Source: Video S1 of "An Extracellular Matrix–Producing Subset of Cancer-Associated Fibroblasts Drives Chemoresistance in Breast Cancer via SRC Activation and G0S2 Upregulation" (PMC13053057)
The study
The authors grow human triple-negative breast cancer cell lines in 3D collagen gels inside microfluidic "tumor-on-chip" devices, with or without primary fibroblasts isolated from patients' breast tumors and with or without chemotherapy drugs (doxorubicin or paclitaxel), and follow the cancer cells by live imaging.

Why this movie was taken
It is the untreated, cancer-cell-only condition of a set that also includes drug-treated and fibroblast co-culture chips. MDA-MB-231 cells alone, no drug, in type I collagen. Single panel: transmitted light (grey) overlaid with red, the CellTrace dye used to stain the cancer cells before loading, and green, a caspase-3/7 reporter in the medium that marks apoptotic cells. Widefield microscope, 5× objective, 37°C. The printed clock runs from 0 h (start of acquisition) to 72 h. Images were acquired every 30 min according to the methods; this file has 73 frames, so probably about 1 h per frame. Scale bar 100 µm.

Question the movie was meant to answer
Without drug or fibroblasts, how do the cancer cells behave in the gel over 72 h in number, appearance, position and apoptosis signal?

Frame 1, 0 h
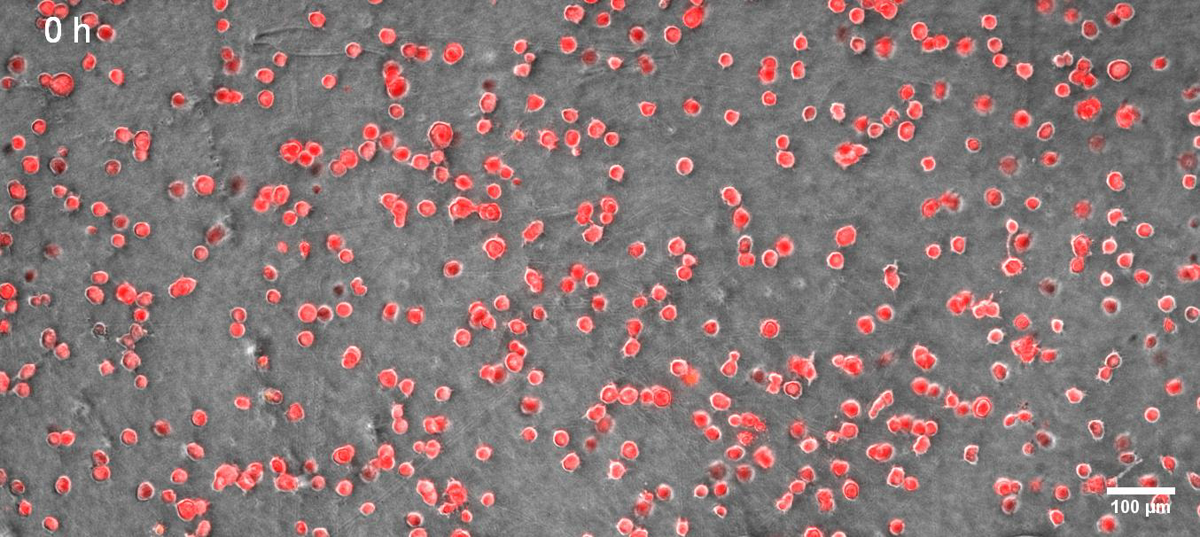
These are MDA-MB-231 cells, a mesenchymal-like triple-negative breast cancer line, embedded in a type I collagen gel that stands in for tumour stroma. In other work in such gels, these cells grip fibrils through β1 integrins, extend actin-driven protrusions, pull with actomyosin and, where pores are tight, cut collagen with membrane-bound proteases such as MT1-MMP. They also divide quickly, roughly every one to two days. CellTrace typically binds intracellular proteins and is shared between daughters, so its signal should fall as cells divide, though growth in volume, protein turnover or dye loss can also dim it. The caspase-3/7 reporter lights up when executioner caspases are active. With no drug or fibroblasts, this chip probes the cells' own balance of growth, movement and death.

At 0 h the population looks freshly seeded. Most of the roughly 400 cells are still rounded, as expected after detachment and casting, and lie singly or in small groups across the gel. A few already have short spikes or slightly elongated bodies, probably early attempts to engage the collagen. CellTrace is strong in nearly all cells; the few dim ones may be out of focus, poorly loaded or damaged. Only about four small bodies carry faint caspase-3/7 signal, so a trace of apoptosis came in with loading but nearly all cells start healthy.

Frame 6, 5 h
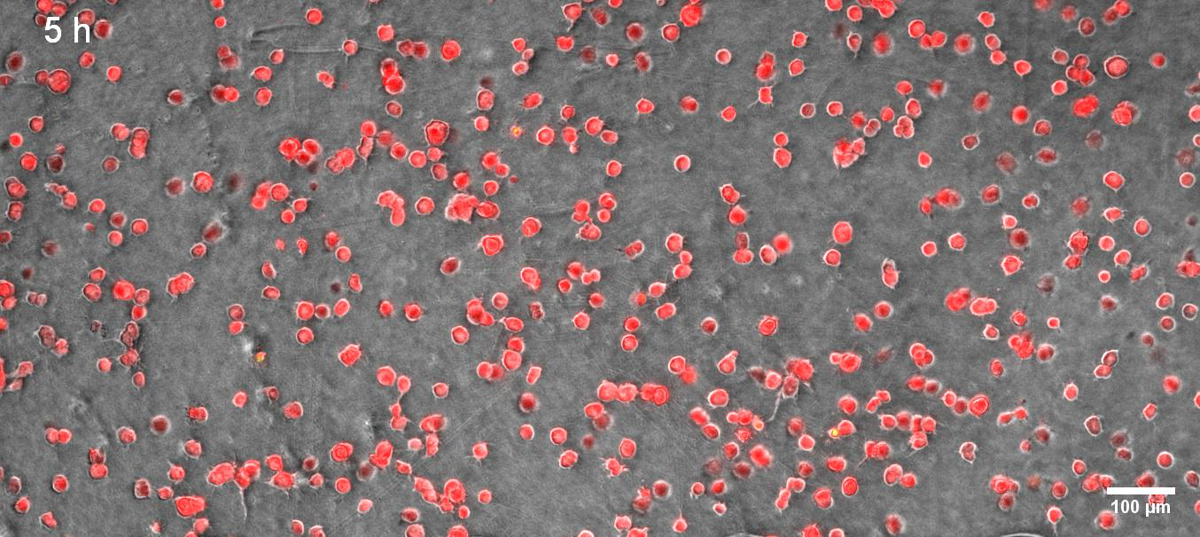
The cells are starting to engage the collagen, but very unevenly, and almost none has begun to migrate. Most stay rounded near their starting places, and the slight shared shift of the field is stage or gel drift. More of them now carry short spikes.

One weakly CellTrace-stained cell in a dense group goes further: within the first hour it sends out several thin branches, which lengthen and are then reduced to one main process about two cell diameters long. This fits actin-driven probing in which branches with good fibril grip are kept and the others retract, though adhesion and force are not visible here. The cell body barely follows, so traction probably does not yet overcome confinement. Elsewhere an isolated cell rounds up, splits into two lobes at 3 h and is one body again an hour later, either a division that did not complete or a burst of blebbing.

Besides the few bodies already positive at the start, new small caspase-3/7 spots appear from about 1 h, one brightening beside a cell next to already granular, fragmented neighbours. Such early, sparse death probably reflects damage from detachment and loading. Cell number and CellTrace show no clear change.

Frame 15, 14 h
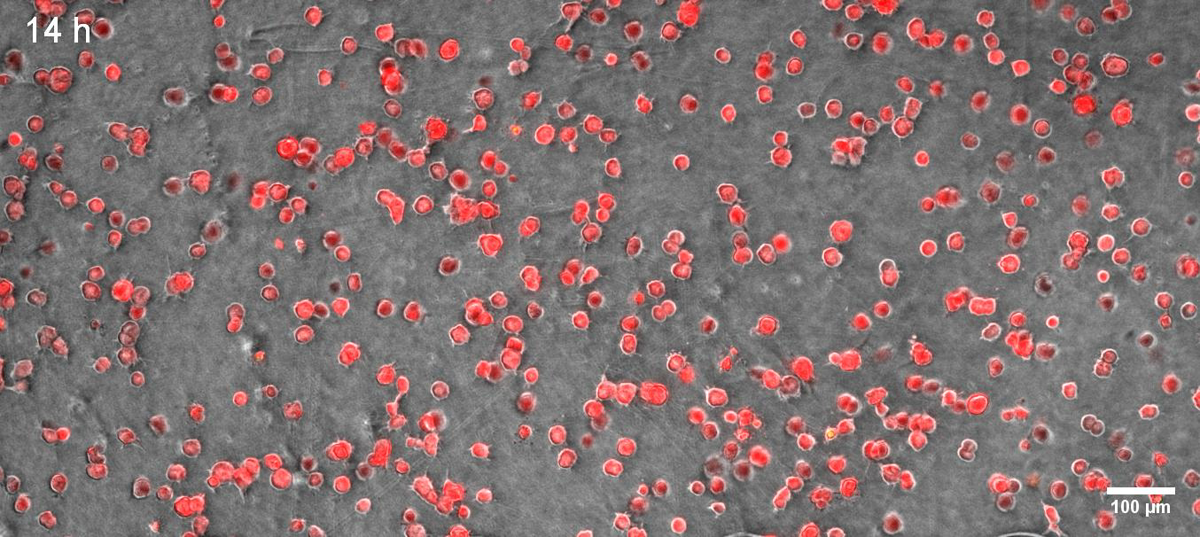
Some cells are now trying to divide and not finishing. In other collagen gels MDA-MB-231 cells can divide normally (PMC4872764), and a dividing cell must push the matrix aside to elongate (PMC7887597). Here several isolated round cells, at 8, 11 to 13 and 13 h, furrow or break into two or three lobes for an hour or a few hours, then become one body again. Aborted cytokinesis is likely, although nuclei are unlabelled and strong blebbing could look similar. Cell number does not rise.

The cells are still testing the gel rather than moving. The long process in the dense group is a stump by 8 h, and a second, thinner one appears at 10 to 11 h and is withdrawn by 12 h.

One pear-shaped cell shatters at 6 to 7 h into a CellTrace-bright core, a small bead and scattered debris, without clear caspase-3/7 signal, so the reporter may miss some deaths. From 9 h the cell above sends a thin process to that bead and holds it to 13 h, but only a stub is left at 14 h. Another small cell flashes caspase-3/7 signal at 6 h and fades within about three hours. Positive spots remain few.

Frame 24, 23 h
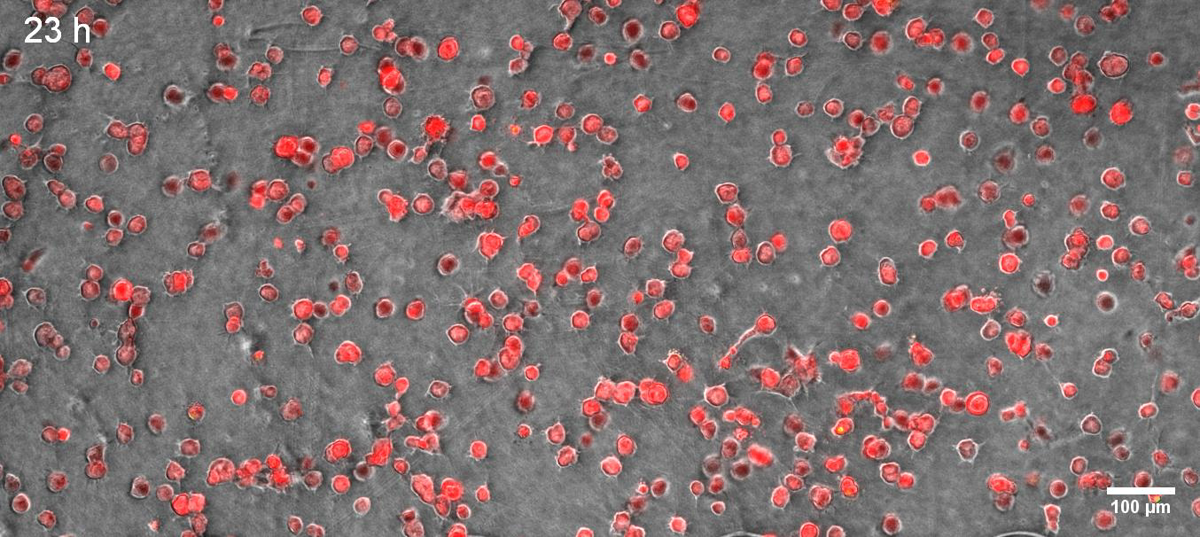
The cells are growing without multiplying. Isolated cells look about 10 to 15% wider than at the start, and each holds CellTrace spread more thinly, dimmer by about a fifth at its centre. More of them attempt division and fail. The cell left of what becomes a beaded chain goes from two lobes at 14 h to three at 15 to 16 h and is one body by 18 h. Others do the same at 17 to 18 h, and one pairs at 22 h and is three-lobed at 23 h. Three lobes suggest faulty, perhaps multipolar, mitosis, but spindles are not visible.

The cell that had withdrawn its thin process re-extends a thicker one along the same line at 15 h. By 16 h it touches the bead left by its shattered neighbour and holds on through 23 h, yet the rounded body stays put, so the nucleus or rear is probably held by the gel. A compact group nearby roughens from about 20 h and sends spikes into the matrix, while neighbouring lobed bodies join into an arched, beaded chain.

A long-lived caspase-3/7-positive fragment passes inside its neighbour's outline between 22 and 23 h, probably engulfed, although overlap in depth is possible. A couple of new spots appear from about 18 to 20 h; apoptosis remains rare.

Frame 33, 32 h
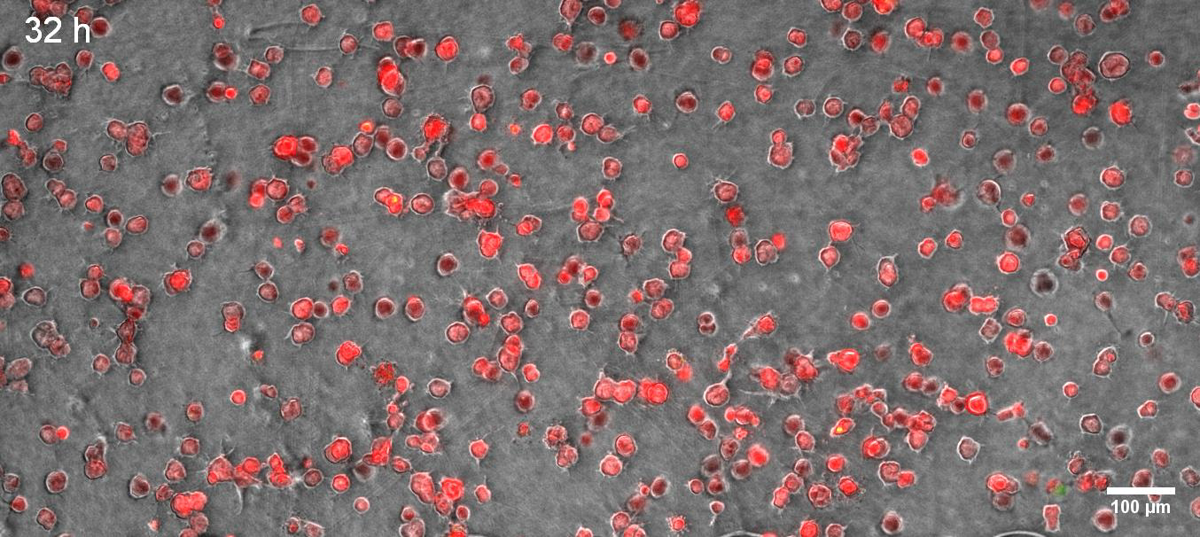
Aborted division and swelling continue, and the cells still fail to turn grip into travel. One isolated cell near the long-armed cell furrows at 29 h, forms a clear pair at 30 h and has three lobes at 31 to 32 h, still joined. The cell that was three-lobed at 23 h is a single, notched body again from 24 h, and several others are lobed for an hour or two between 27 and 30 h before rounding up. Cells that replicate but do not separate would be expected to grow large and possibly polyploid, and the population does look larger and paler while its number does not rise.

The long-armed cell keeps its arm and anchored body through 30 h, but by 32 h the stretch before its neighbour's remains is thin and the body rougher. The arm may be emptying or losing hold. The beaded chain looks interrupted around 26 h, then joined again, which fits soft bodies being squeezed and reshaped. The spiked group stays in place while its spikes shift.

Death remains scattered. A diffuse, fragmented caspase-3/7-positive patch appears by 29 h and persists, and another cell gains signal at 31 h. One cell becomes granular and CellTrace-dense from about 29 h without clear reporter signal, probably dying by an uncertain route.

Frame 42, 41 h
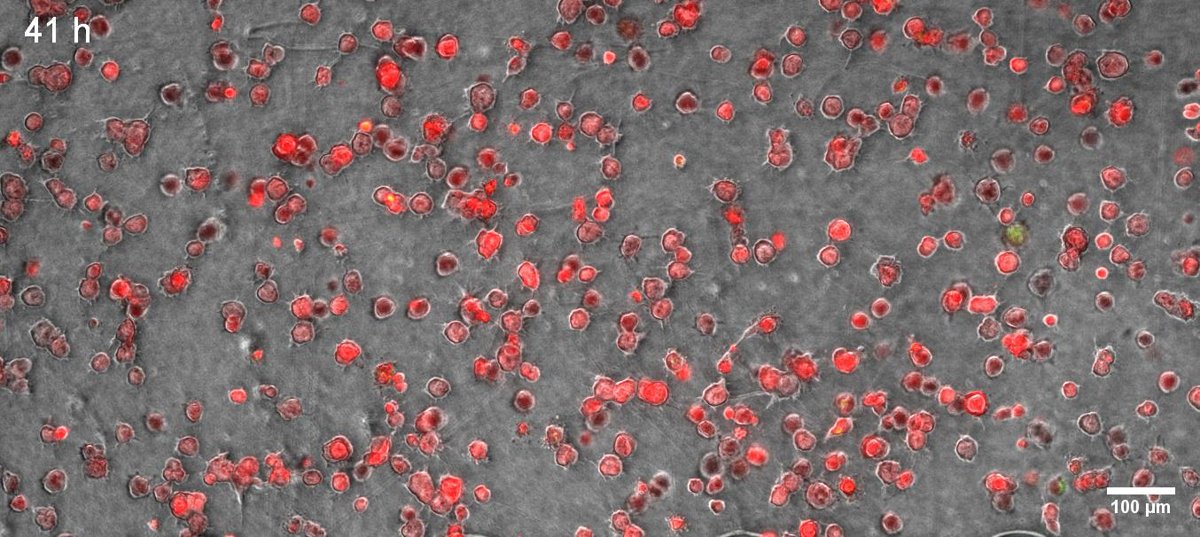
Apoptosis is now reaching more cells, including one whose division had failed. The paired cell of the last interval draws its lobes back together at 33 to 34 h and is one rounded body by 36 h, so that division was abandoned. The cell at one end of the beaded chain, which broke into lobes and re-merged at 13 to 18 h, gains caspase-3/7 signal from 36 to 37 h. A cell left with two or more genomes may arrest or die, which could explain this, but one case cannot show it. The chain beside it thins its link to that cell at 37 h, is a separate rod by 38 h and a compact clump by 41 h, through contraction or collapse.

An isolated cell elsewhere turns diffusely positive by 38 h and stays so, while a small round cell loses most of its CellTrace and gains a reporter spot between 40 and 41 h. Such late, scattered onset fits sporadic death better than loading damage alone. Another cell abruptly becomes dark, granular and spiky by 41 h without clear reporter signal, so contraction or early death is possible.

The long-armed cell keeps its tether. Cells go on enlarging and paling, to about two-thirds of their starting CellTrace brightness at the centre, without any rise in number.

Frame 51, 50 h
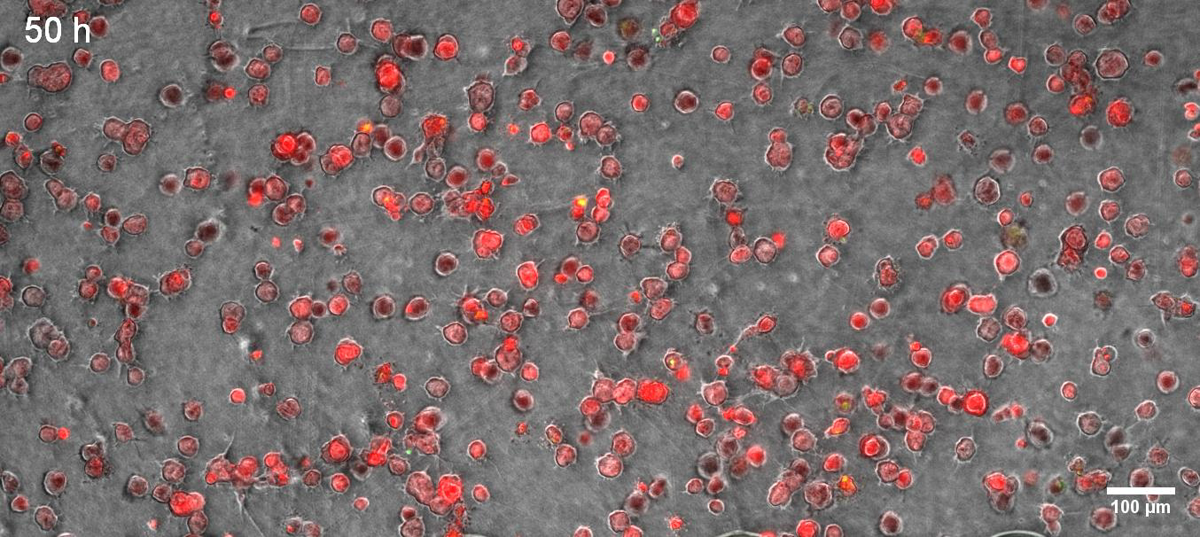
The cells are still remodelling in place, and more of them are entering apoptosis; reporter-positive bodies now number about 27, against about four at the start, among some 400 cells. The long-armed cell keeps its tether. Beyond the arm's tip lie the bead and core of the neighbour that shattered early, and by 49 to 50 h this core has separated into a pale, rounded compartment and a CellTrace-dense piece. A thin strand still joins the arm to the bead, so the grip is long-lasting but has never moved the body. The neighbouring spiked group extends its spikes most clearly around 46 to 48 h, then partly withdraws them without dispersing.

Signals appear one by one. A cell below that group, already positive at about 20 to 31 h and then dim, flares again at 43 h, and a clustered cell lights up at 48 h. A smooth round cell roughens by about 46 h and shows only a faint spot by 50 h, so surface collapse may precede detectable caspase activity. The diffusely positive isolated cell fades, perhaps through membrane rupture and leakage. Since signal can fade and return, positive cells at one moment undercount cumulative death. One more isolated cell becomes lobed at 42 h and rounds up, and number still does not rise.

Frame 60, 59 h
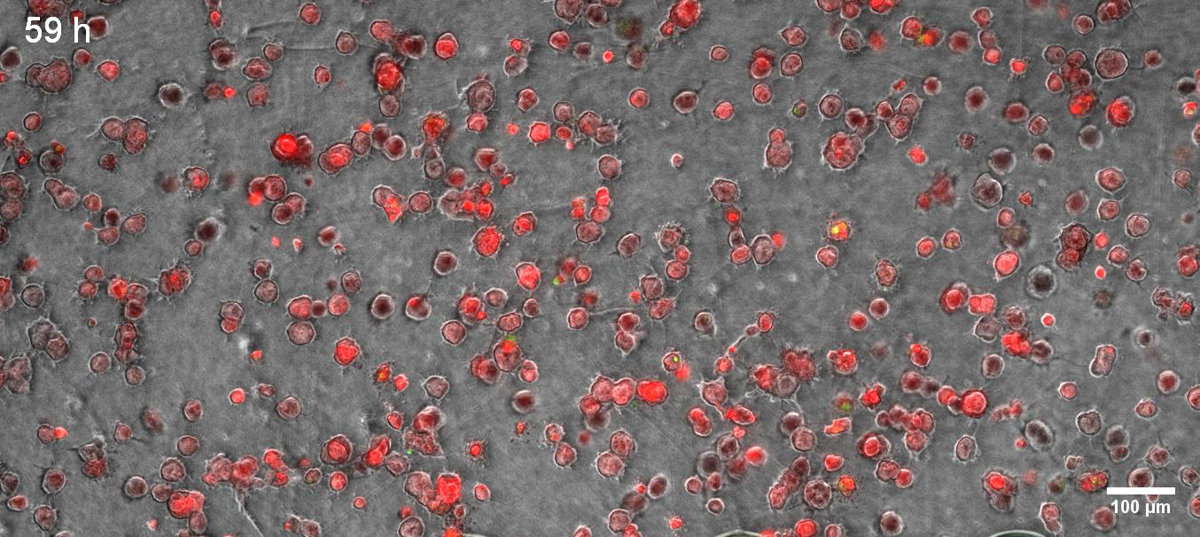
The cells keep probing without leaving, while a minority goes on dying one by one. The smooth cell that roughened by 46 h supports the earlier idea that its surface collapses before strong caspase activity. Granules gather around it by 52 h, its caspase-3/7 signal becomes clear at 53 to 55 h, and a bright focus persists from 56 h, probably where reporter dye collects in condensed chromatin. New signals also appear by 56 h in two cells within scattered groups, yet the bright spot in the clustered cell is gone by 52 h, so positivity can be brief.

A cell that went through a lobed, unfinished division at 27 h becomes dark and granular from about 58 h, a second hint that such cells can die long afterwards. Not every deformation is fatal: one CellTrace-bright round cell becomes lobed at 54 h, pear-shaped at 56 h, then rounds again, as reversible cortical contraction would produce.

The spiked group extends thin branches without moving its bodies, and the long-armed cell remains joined by a fine strand to its neighbour's remains. Many survivors are now clearly swollen, with CellTrace about half as bright at the centre as at the start, while cell number shows no rise.

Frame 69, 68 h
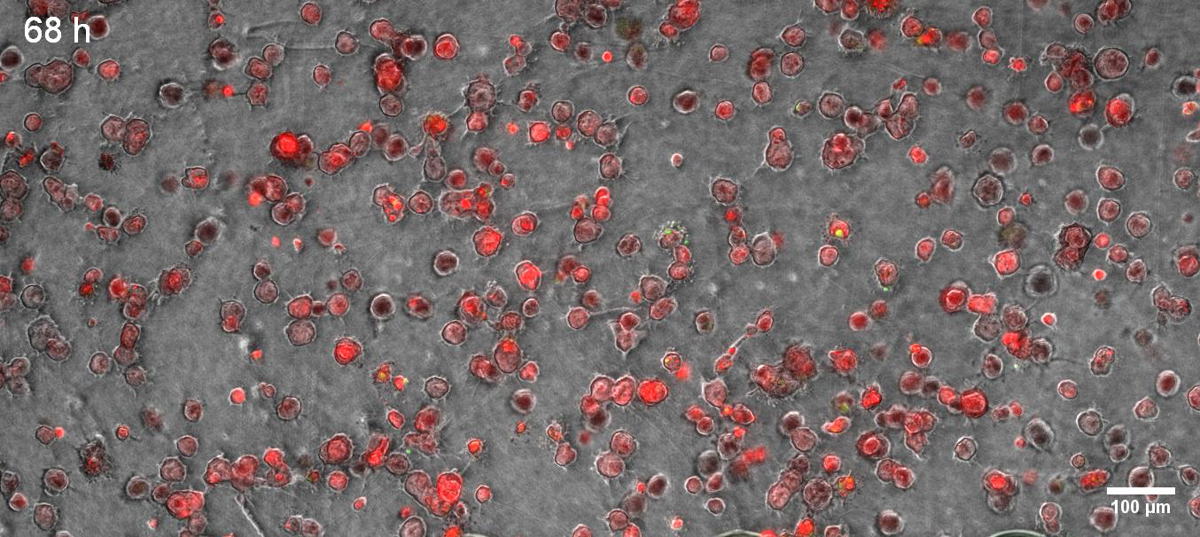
The cells are finishing apoptosis in place, while the survivors stay anchored and keep reworking their surfaces. A round cell with a rough rim and little CellTrace acquires scattered caspase-3/7-positive granules by 62 h and remains a speckled shell at 68 h. This fits apoptotic blebs carrying reporter-stained DNA fragments, although uneven reporter trapping is possible. The isolated cell whose pairing was abandoned at 33 to 36 h shows weak reporter signal from 59 to 67 h, the third such cell to decline. The remains at the end of the long arm light up briefly at 60 to 62 h, more than two days after that neighbour shattered. The earlier dying cell with the bright focus shows extra positive granules at its edge around 60 to 62 h, then keeps one compact focus, probably condensed chromatin. The signal at 68 h again understates the total dead.

The spiked group draws its bodies together and roughens from about 64 h without dispersing. From 67 h its dim middle cell, the one that threw out the movie's first branches, carries faint reporter specks, so death is probably beginning there. The long-armed cell still holds its beaded strand. A dim cell becomes notched or two-lobed from about 66 h, through attempted division or damage. Cell number shows no obvious rise.

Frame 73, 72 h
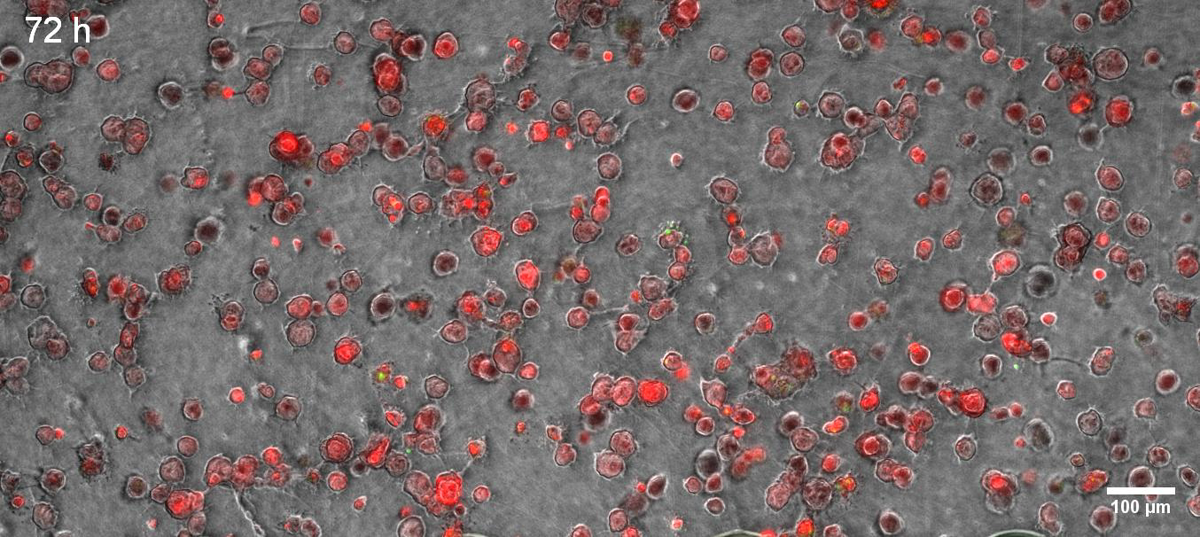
The population ends the movie anchored, still gripping collagen, and losing cells one at a time, but its cells are not the ones it began with. Isolated cells have typically drifted less than half a cell diameter, yet their outlines are about a third wider, roughly 30 µm against 22 µm, which for spheres is more than a doubling of volume. CellTrace at the centre has fallen to about half. Total CellTrace per cell has fallen less, to about 60%, so swelling explains part of the paling and dye or protein loss probably the rest. Some small, compact cells keep their brightness, so bleaching alone cannot account for it.

A CellTrace-bright round cell draws out into a teardrop by 70 h and keeps its tail to 72 h, while a thin process from a nearby clustered cell thickens and appears to reach a neighbour. Both fit polarised pulling on fibrils, yet neither body travels.

Two other cells shrink or turn granular by about 70 h without clear caspase-3/7 signal. The dying cell with the bright focus loses it between 71 and 72 h and is left as two CellTrace clumps. The spiked group grows more granular and tinted, strengthening the case for death there. The two-lobed cell is one round body again. Together with the earlier aborted furrows, this points to growth without completed division rather than quiescence.

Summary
MDA-MB-231 cells in collagen can in principle grip fibrils, extend actin-driven protrusions and pull their bodies along. Here they reached out but hardly travelled: isolated cells moved only a few micrometres in 72 h. What they mainly did was grow without multiplying. From 3 h, and mostly between about 11 and 30 h, isolated round cells furrowed or broke into two, three or more lobes for an hour or a few hours, then became one body again. Outlines widened by about a third, and CellTrace spread thinner, to about half its starting brightness at the cell centre, while number did not rise.

One cell held a long arm from 16 h. It ended on the remains of a neighbour that had shattered at 6 to 7 h, and the body stayed put. A neighbouring group spiked repeatedly without dispersing, then became granular with faint caspase-3/7 signal from 67 h. Reporter-positive bodies rose from about four at 0 h to about 30 from 58 h onward, and individual signals often faded.

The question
The movie answers most of it. Number: no increase; about 425 CellTrace-stained bodies are detected at 0 h and about 375 at 72 h, the fall including cells that became too dim to count as well as losses. Appearance: small, smooth, bright cells become large, rougher and paler. Position: most cells stay where they were seeded. Apoptosis: a scattered minority, rising slowly, and undercounted because signals are transient and some cells collapse without one. In the paper's companion chip with doxorubicin and no fibroblasts, over 200 reporter-positive bodies are seen by 72 h and CellTrace-stained area falls to about a third, so death here is low by comparison. Whether division sometimes completes in crowded groups, and what happens to nuclei, stays open.

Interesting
1. Many cells seem to start division and not finish. In a sample of about 40 isolated cells followed hourly, over a dozen showed a lobed episode and none clearly separated into two. In other collagen gels these cells can divide normally (PMC4872764), and dividing cells must make room to elongate (PMC7887597). Confinement, or stress from dye and illumination, could block the last step and leave large, polyploid cells; such giant cells can form by cytokinesis failure, fusion or endoreplication (PMC11269155). Confidence is high for lobing and re-merging, moderate for failed cytokinesis, low for cause. A nuclear marker, a membrane label, softer gels and unstained cells would test it.

2. Three cells that had re-merged after lobing later declined: one gained caspase-3/7 signal about 20 h afterwards, one showed weak signal about 25 h afterwards, and one turned dark and granular about 30 h afterwards. Failed division may feed the slow rise in death, but many lobed cells survived to 72 h. Confidence is low; lineage scoring of all cells would settle it.

3. A caspase-3/7-positive fragment passed inside its neighbour's outline at 22 to 23 h. Engulfment of a dying cell would remove evidence of death from the field. Confidence is moderate, since overlap in depth could look the same. Confocal sections would decide.

